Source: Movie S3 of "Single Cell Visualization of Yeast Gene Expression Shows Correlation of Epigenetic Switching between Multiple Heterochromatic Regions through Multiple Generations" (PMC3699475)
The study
The authors place fluorescent reporter genes at the edges of silenced chromosome regions (HMR, HML, telomere) in Saccharomyces cerevisiae and follow expression by time-lapse imaging as single cells divide over many generations.

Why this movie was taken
It follows strain FUY263 (HMR-left PEV/Euchromatin; PEV = position effect variegation), with no histone-modifier gene deleted. HTB1-EGFP (tagged histone H2B, green) is inserted at the HMR-left region on chromosome III and reports expression there. HTB1-2x mCherry (red), at the euchromatic HIS3 locus on chromosome XV, is the reference. Overlap of green and red appears yellow. One merged panel: DIC (grey) plus both fluorescence channels. Cells are in a microfluidic plate, imaged with a 40x objective. The printed clock runs from 00:00:00 to about 16:03 (h:min) over 25 frames, about 40 min apart. No scale bar is visible in the first or last frame.

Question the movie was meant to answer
How does expression of the HMR-left reporter, compared with the euchromatic reference, behave in individual cells and their descendants through repeated divisions?

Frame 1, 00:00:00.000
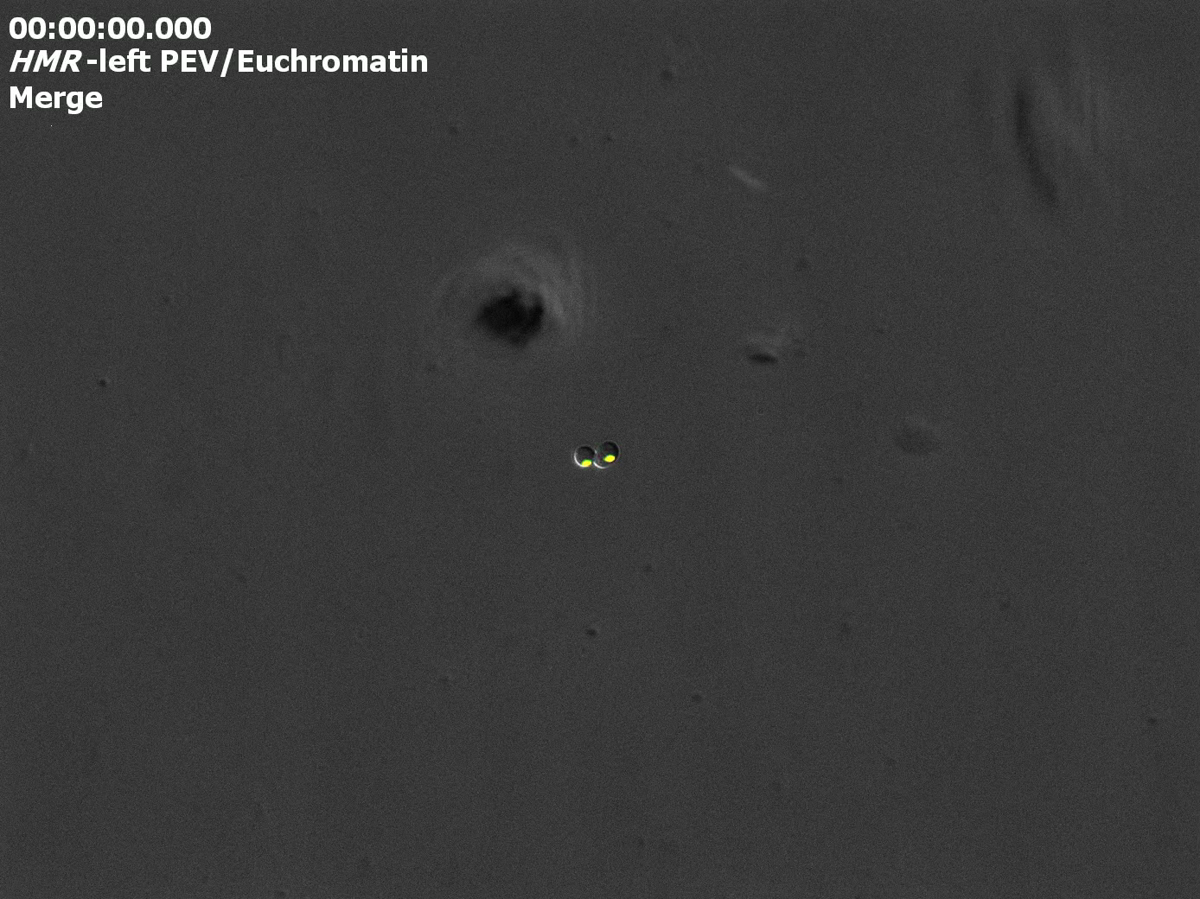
Two budding yeast founders carry the same histone H2B gene in two chromatin settings. The EGFP-tagged copy sits beside HMR, where, from other work, silencers recruit Sir proteins. Sir2 deacetylates histones, and Sir3 and Sir4 bind the deacetylated nucleosomes and spread, shutting down transcription. At the edge of such a domain, spreading is uncertain, so genetically identical cells can hold a gene on or off and pass that state to their daughters. The mCherry-tagged copy, in euchromatin on another chromosome, reports the cell's general capacity to make H2B. Loss of EGFP alone would therefore point to local silencing, while loss of both would suggest a global change.

At the start, both reporters are present in both cells: each has one compact nucleus where EGFP and mCherry overlap strongly, pressed to one side, probably by the large vacuole. The HMR-left gene has thus been expressed in these cells or their recent ancestors. H2B is stable once in chromatin, so the signal shows accumulated protein and cannot prove the gene is active now; after silencing, it would fade mainly by dilution through divisions. The cells touch and are probably a mother and daughter, so their matching states may be inherited, which their descendants will test.

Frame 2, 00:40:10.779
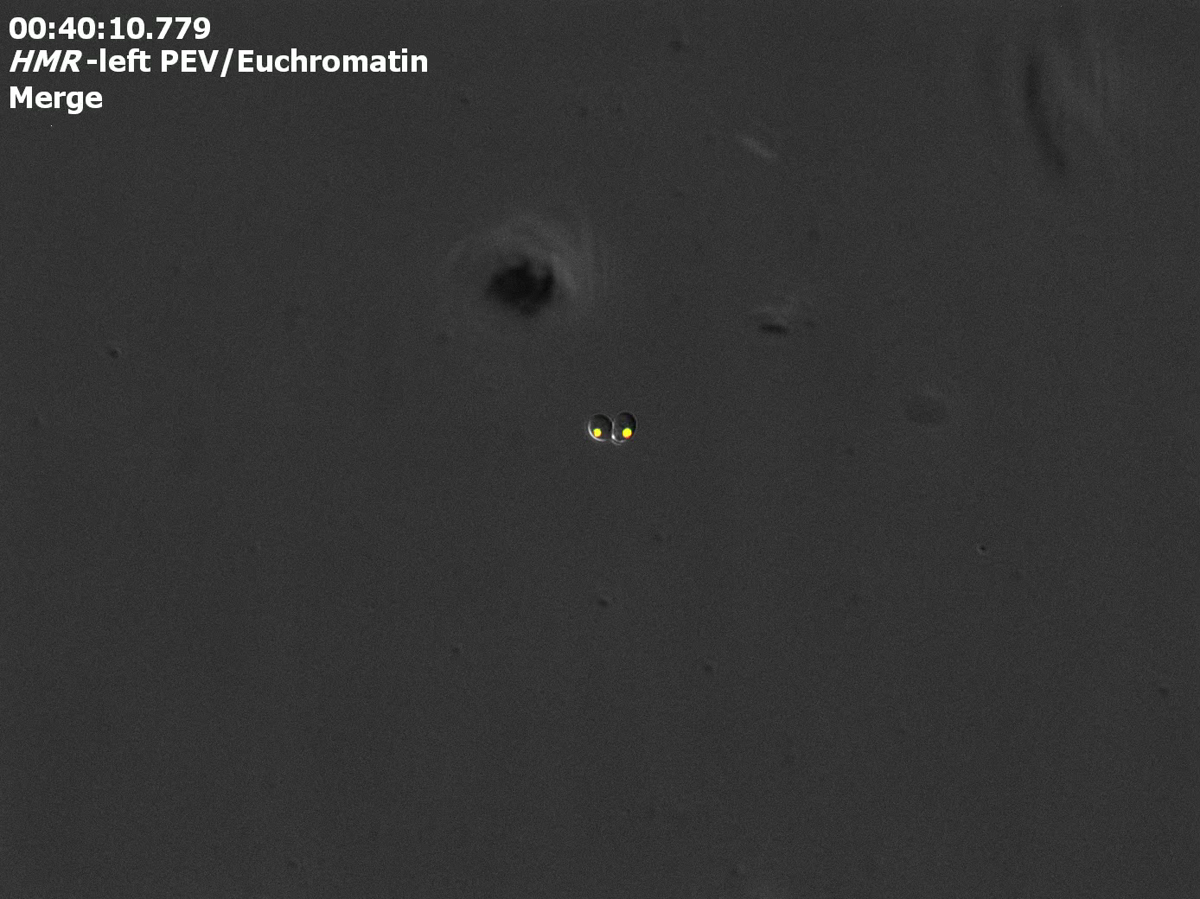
The two founders are falling out of step: the right one has probably passed Start, the commitment point that cells reach only after enough growth, while the left one may still be in G1. A small rounded bump without a nucleus now projects at the base of the right founder, beside the contact with its neighbour, and is probably a new bud. Both cell bodies have grown and become more oval.

The nuclei have changed from flattened to round, probably because the vacuole presses on them less as the cells resume growth, although nuclear rotation could look similar.

The right nucleus holds nearly half as much mCherry again as before, against about a fifth more in the left. In other work, yeast H2B is made in a burst from late G1 into S phase (PMC3115976), so the right founder is probably packaging newly replicated chromatin, though focus could contribute. EGFP still overlaps mCherry strongly in both nuclei, so neither cell shows selective loss of the HMR-left product. This is a weak test of silencing, because without division the existing tagged histone is not shared out, and a newly silenced reporter could look unchanged.

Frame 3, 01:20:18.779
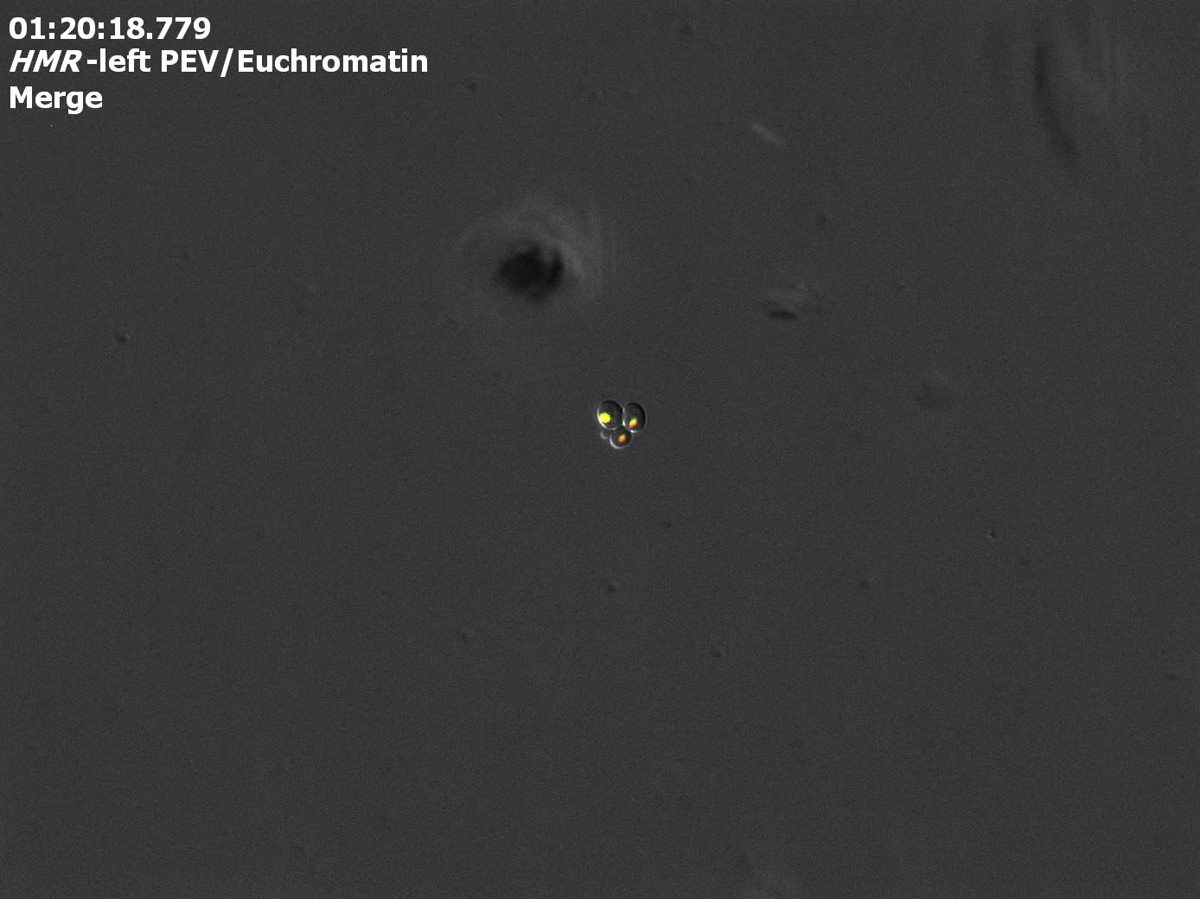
The right founder has completed a nuclear division, and the left founder is a step behind in its own cycle. A third cell with its own compact nucleus now sits in the cleft below the founders, so replicated chromosomes have been pulled into the bud that was emerging there. The right founder is very probably the mother: its nucleus has shrunk, and the mCherry in it and the new nucleus together equals what it held alone 40 minutes ago, as expected when existing chromatin is shared between two cells. The left nucleus has instead gained more than half as much mCherry again, and a small bump beside that cell, with no nuclear signal, is probably its new bud, placing it around S phase or G2.

Both reporters persist in all three nuclei. The new nucleus leans toward mCherry, with an EGFP share about two thirds of its mother's, but old tagged histones should be passed on in similar proportions, so focus or channel offset could explain this; it is not yet evidence of silencing.

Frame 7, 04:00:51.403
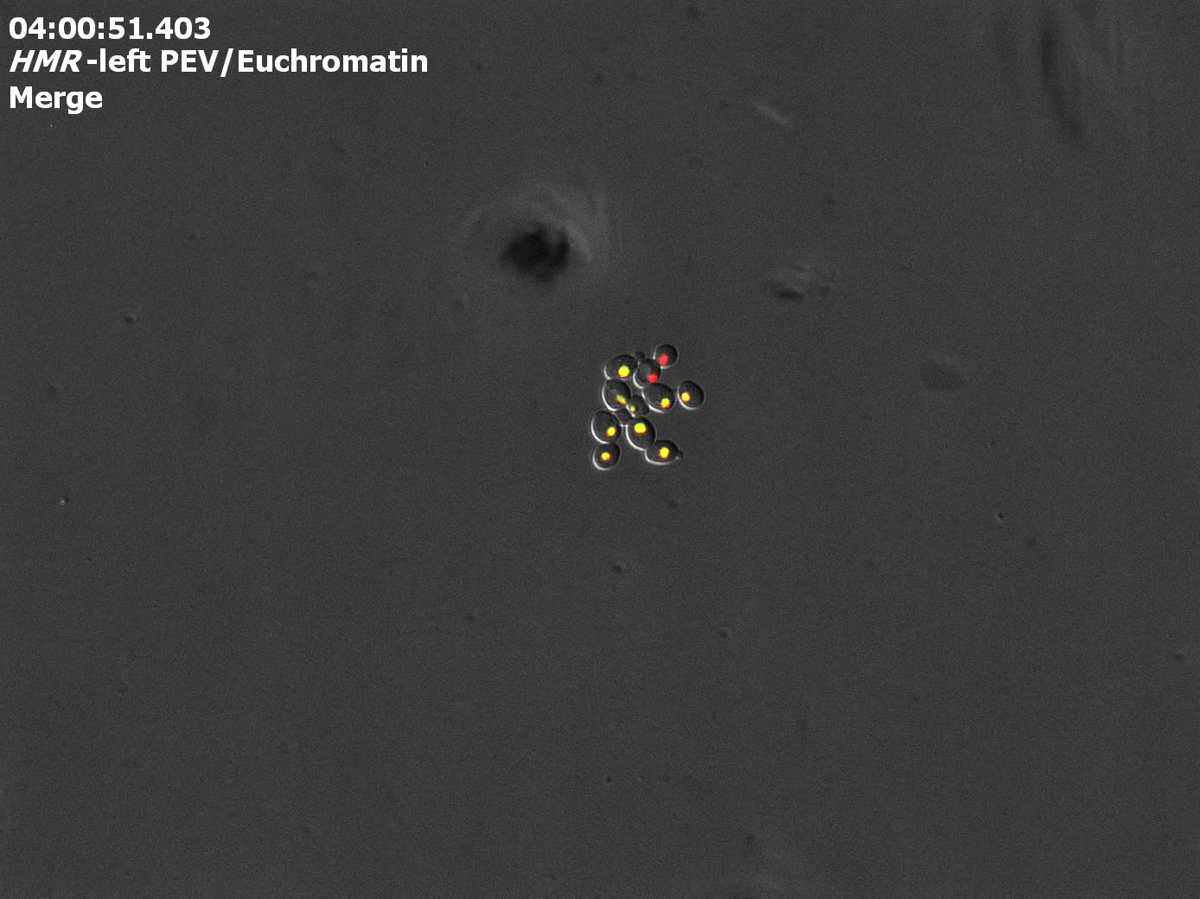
A mother and her daughter have probably diverged in HMR-left activity. When the right founder's upper daughter received its nucleus at 02:40, both cells were EGFP-poor. By 03:20 the founder had doubled its mCherry and EGFP was strong again, whereas the daughter had nearly tripled its mCherry but gained very little EGFP. That daughter and its own new daughter now show strong mCherry and almost no EGFP. Making one H2B without the other argues against a general loss of H2B synthesis and points to local silencing, probably because Sir proteins cover the reporter in this branch. The shared state fits inheritance, although a daughter also receives its mother's existing histones.

The fall at the founder's division was too steep for sharing alone: mother and daughter together kept about a third of the visible EGFP while mCherry was conserved. Focus or a display cut-off probably exaggerated it, so the founder need not have switched off and on again. The earlier mCherry-leaning daughter gives a clearer gain: by 03:20 it and its own daughter held about four times its earlier EGFP but only twice its mCherry, so its gene was probably active.

The colony has reached eleven nucleated cell bodies. The left founder's bud did become a daughter, and that founder now appears to be in anaphase, its stretched chromatin entering another bud.

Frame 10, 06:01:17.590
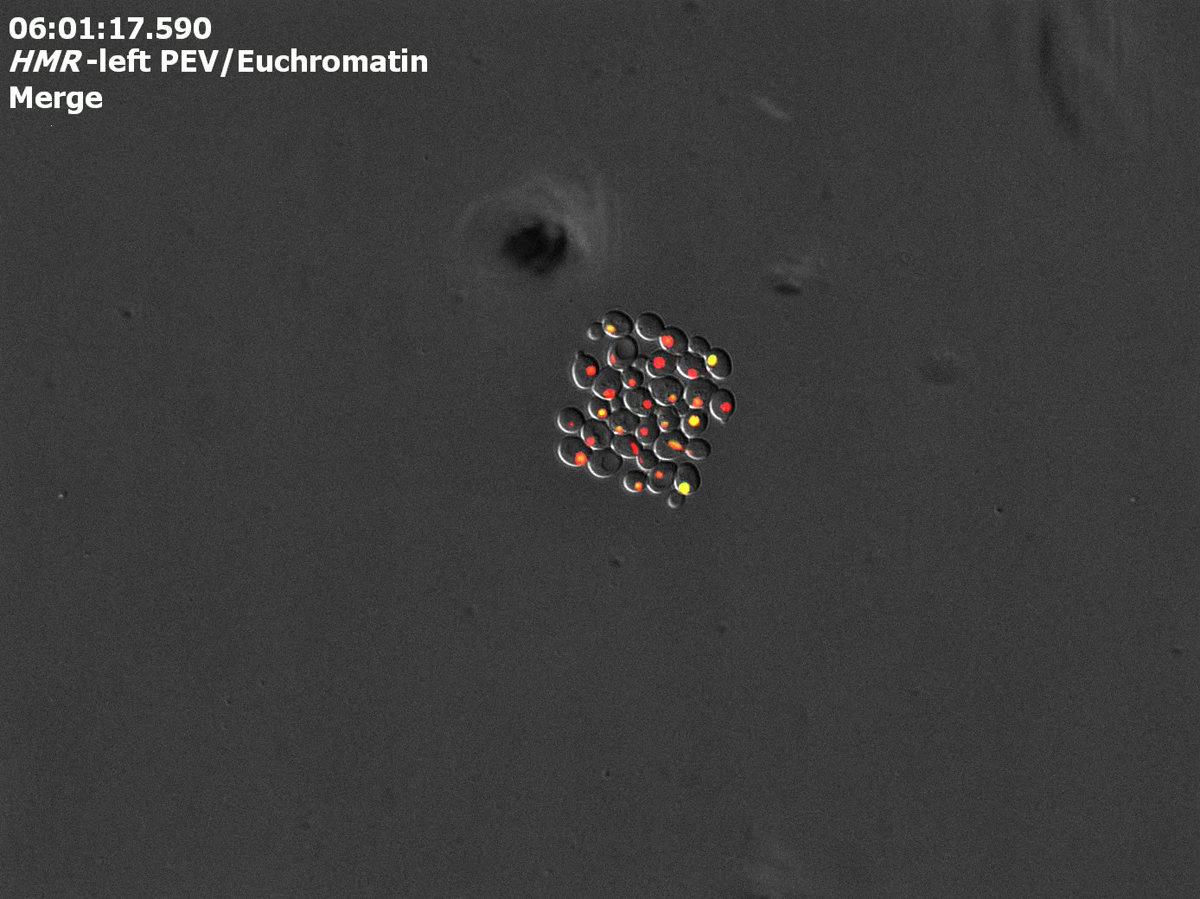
Much of the colony is losing the HMR-left product, probably because Sir-dependent silencing has taken hold in several lineages. Nuclei have multiplied from eleven to about 28, roughly 1.3 doublings. Nearly half now show no visible EGFP, about two fifths are intermediate, and only three are EGFP-rich. At that pace, dilution of a stable histone would lower EGFP only about 2.5-fold. The loss runs further: the colony's total visible EGFP fell by about a quarter over the last 80 minutes while its mCherry rose by more than half. Division shares stable histone without destroying it, so faint EGFP dropping below the display's cut-off, or focus, probably exaggerates the loss. EGFP-poor nuclei may therefore still hold some product, and intermediate ones could be diluting it or transcribing weakly; in other work, silencing at HMR tightens gradually over several cell cycles (PMC7398696).

Strong mCherry argues against a general H2B shortage. Bleaching would not readily spare the bright EGFP nuclei at the colony's right and lower edges, and a companion strain with both reporters in euchromatin keeps EGFP in nearly every nucleus at the same age.

The early EGFP-poor pair did not stay uniform: by 04:40 the mother had regained some EGFP while its daughter stayed nearly without, so that silencing may have been incomplete.

Divisions continue regardless of reporter state: a mixed nucleus and an mCherry-dominant one are both stretched, probably in anaphase.

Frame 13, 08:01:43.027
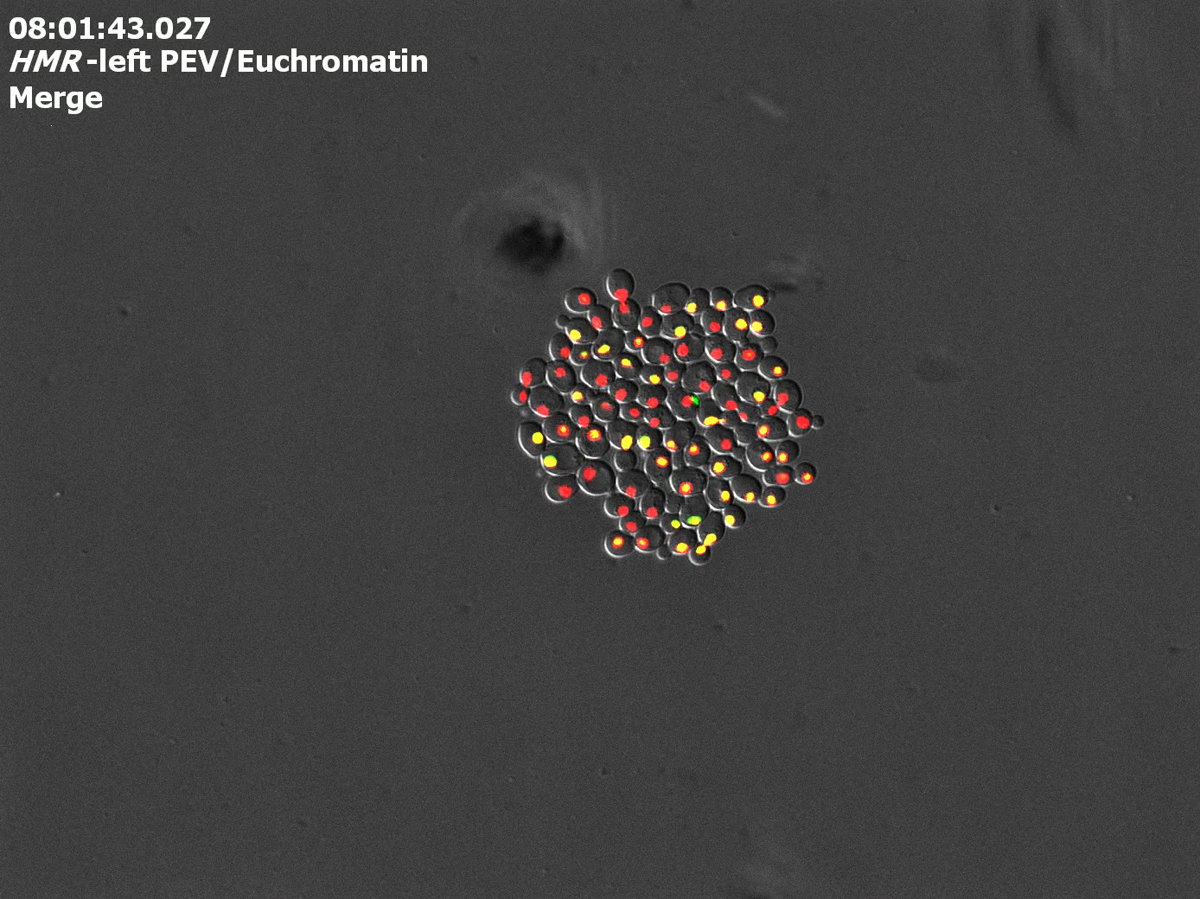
The colony now holds both expression states side by side, and the HMR-left gene has probably switched back on in some lineages. EGFP-rich nuclei have risen from 3 of 27 to 19 of about 79, a sixfold increase while the colony only tripled, and they now appear at the left edge and in the interior, where mCherry-dominant or mixed nuclei prevailed. Dilution can only lower EGFP-H2B, so Sir coverage of the reporter was probably lost in some of these cells, allowing new synthesis. Others may have been weakly active already, with faint EGFP rising back into the visible range. Better focus could also brighten EGFP, but would not readily explain sharp differences between neighbours.

EGFP-rich groups at the upper right and lower right lie where EGFP-rich cells were earlier, consistent with inheritance, while mCherry-dominant cells still make up about half of the colony. Daughters also receive old histones, so kinship in reporter state alone is not proof.

An mCherry-dominant nucleus at the top and an EGFP-rich one at the lower edge appear to be in anaphase, so both states remain compatible with division.

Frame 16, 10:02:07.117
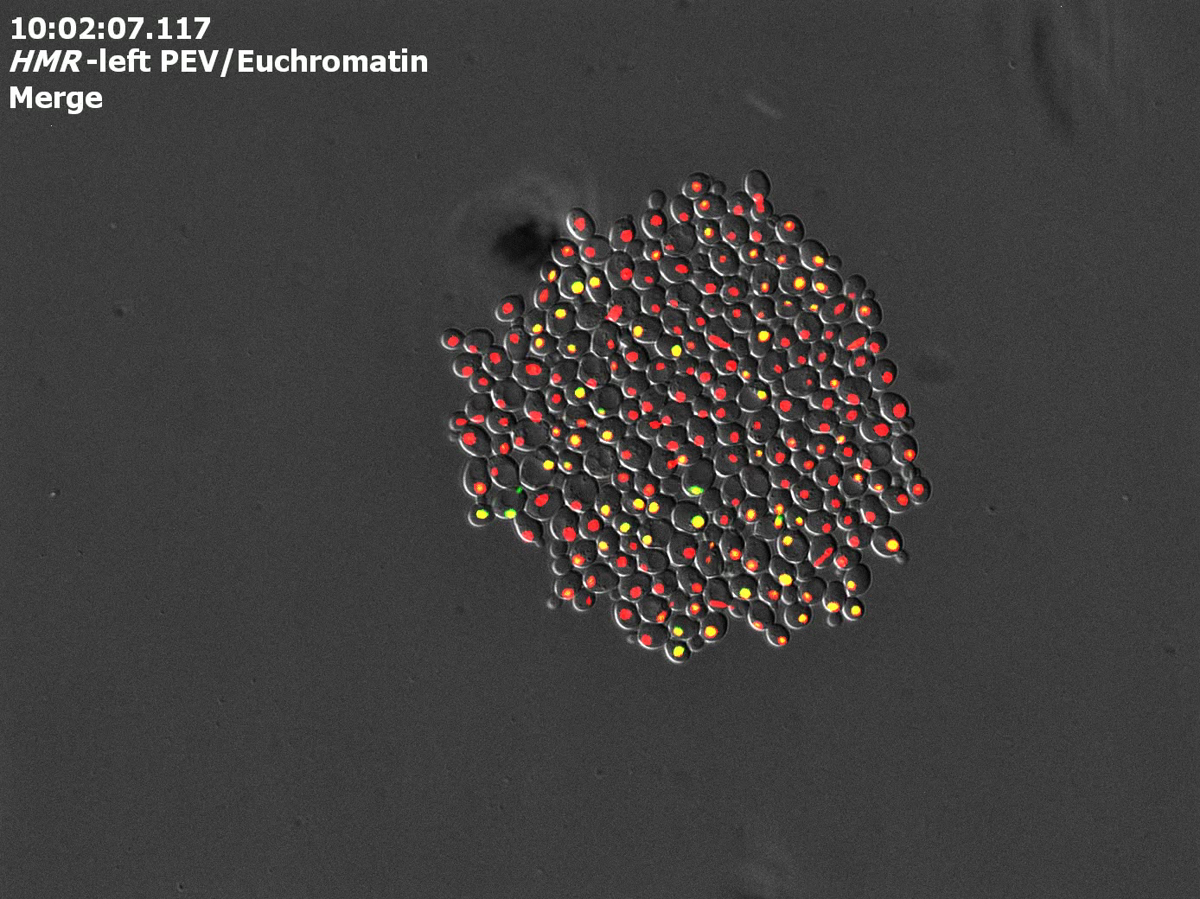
Silencing at HMR-left now prevails, yet EGFP-rich groups persist, so the two expression states probably last for several divisions while switching remains possible. The colony grew from about 80 to about 210 nuclei; the mCherry-dominant share rose from about half to three quarters, and the EGFP-rich share halved to about an eighth. EGFP-rich nuclei persist as small groups along the lower-left edge, in the lower interior and near the upper-left margin, beside mCherry-dominant neighbours in the same medium. A local, inherited chromatin state explains this mosaic better than a shared environmental signal.

The upper-right group, where about eight nuclei were EGFP-rich 40 minutes ago, now has one, and the rest look intermediate or mCherry-dominant. The colony grew only about 1.4-fold in that time, and dilution would need nearly all these cells to stop synthesis together. Independent silencing in each lineage is an unlikely cause of so joint a fall, so a focus change across this part of the colony probably contributes.

Several mCherry-dominant nuclei are elongated, probably in anaphase, so silencing the reporter does not block division. The euchromatic copy evidently keeps supplying H2B, since mCherry stays strong as the chromatin multiplies.

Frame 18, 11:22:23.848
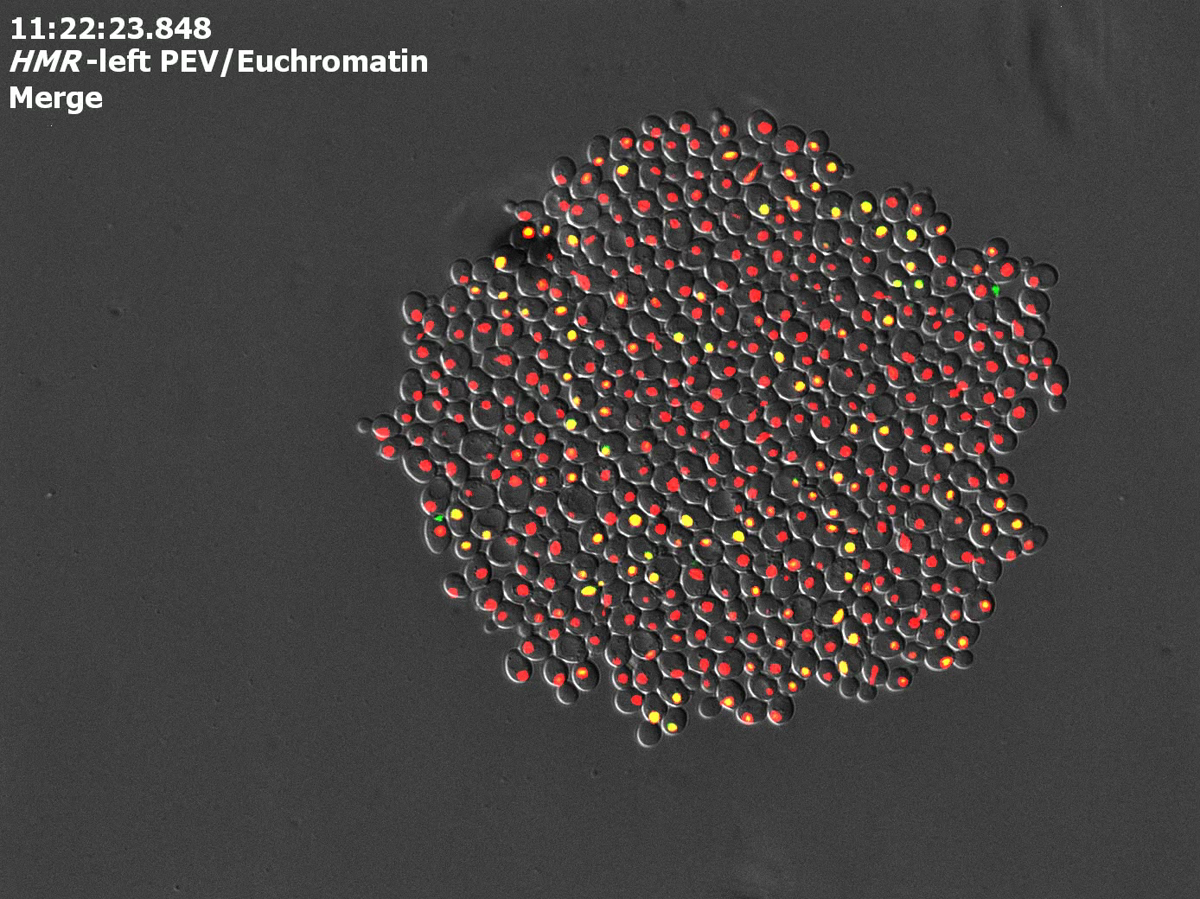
Both expression states are being maintained through about another doubling: the colony's area and its count of nuclei have both nearly doubled, to about 390 nuclei. Most nuclei remain mCherry-dominant, including long stretches of the left margin and centre-right interior, so Sir-dependent silencing probably persists there across divisions.

EGFP-rich clusters also survive at the lower-left edge, the lower tip and the lower right. One round of division without synthesis would roughly halve stable EGFP-H2B, yet these clusters stay bright. The lower-left one has gained members and the lower tip still holds about three, so their HMR-left gene is probably still active. An elongated EGFP-rich nucleus at the lower right is probably in anaphase, passing tagged chromatin to both products. The EGFP-rich share of the whole colony slips slightly, to about a tenth, so the expressing families grow a little more slowly than the rest or lose some members to silencing.

At the upper right, about seven nuclei are strongly EGFP-rich again, so that group kept or regained expression. Scattered intermediate nuclei elsewhere could be switching either way, and still frames cannot separate reactivation from dilution.

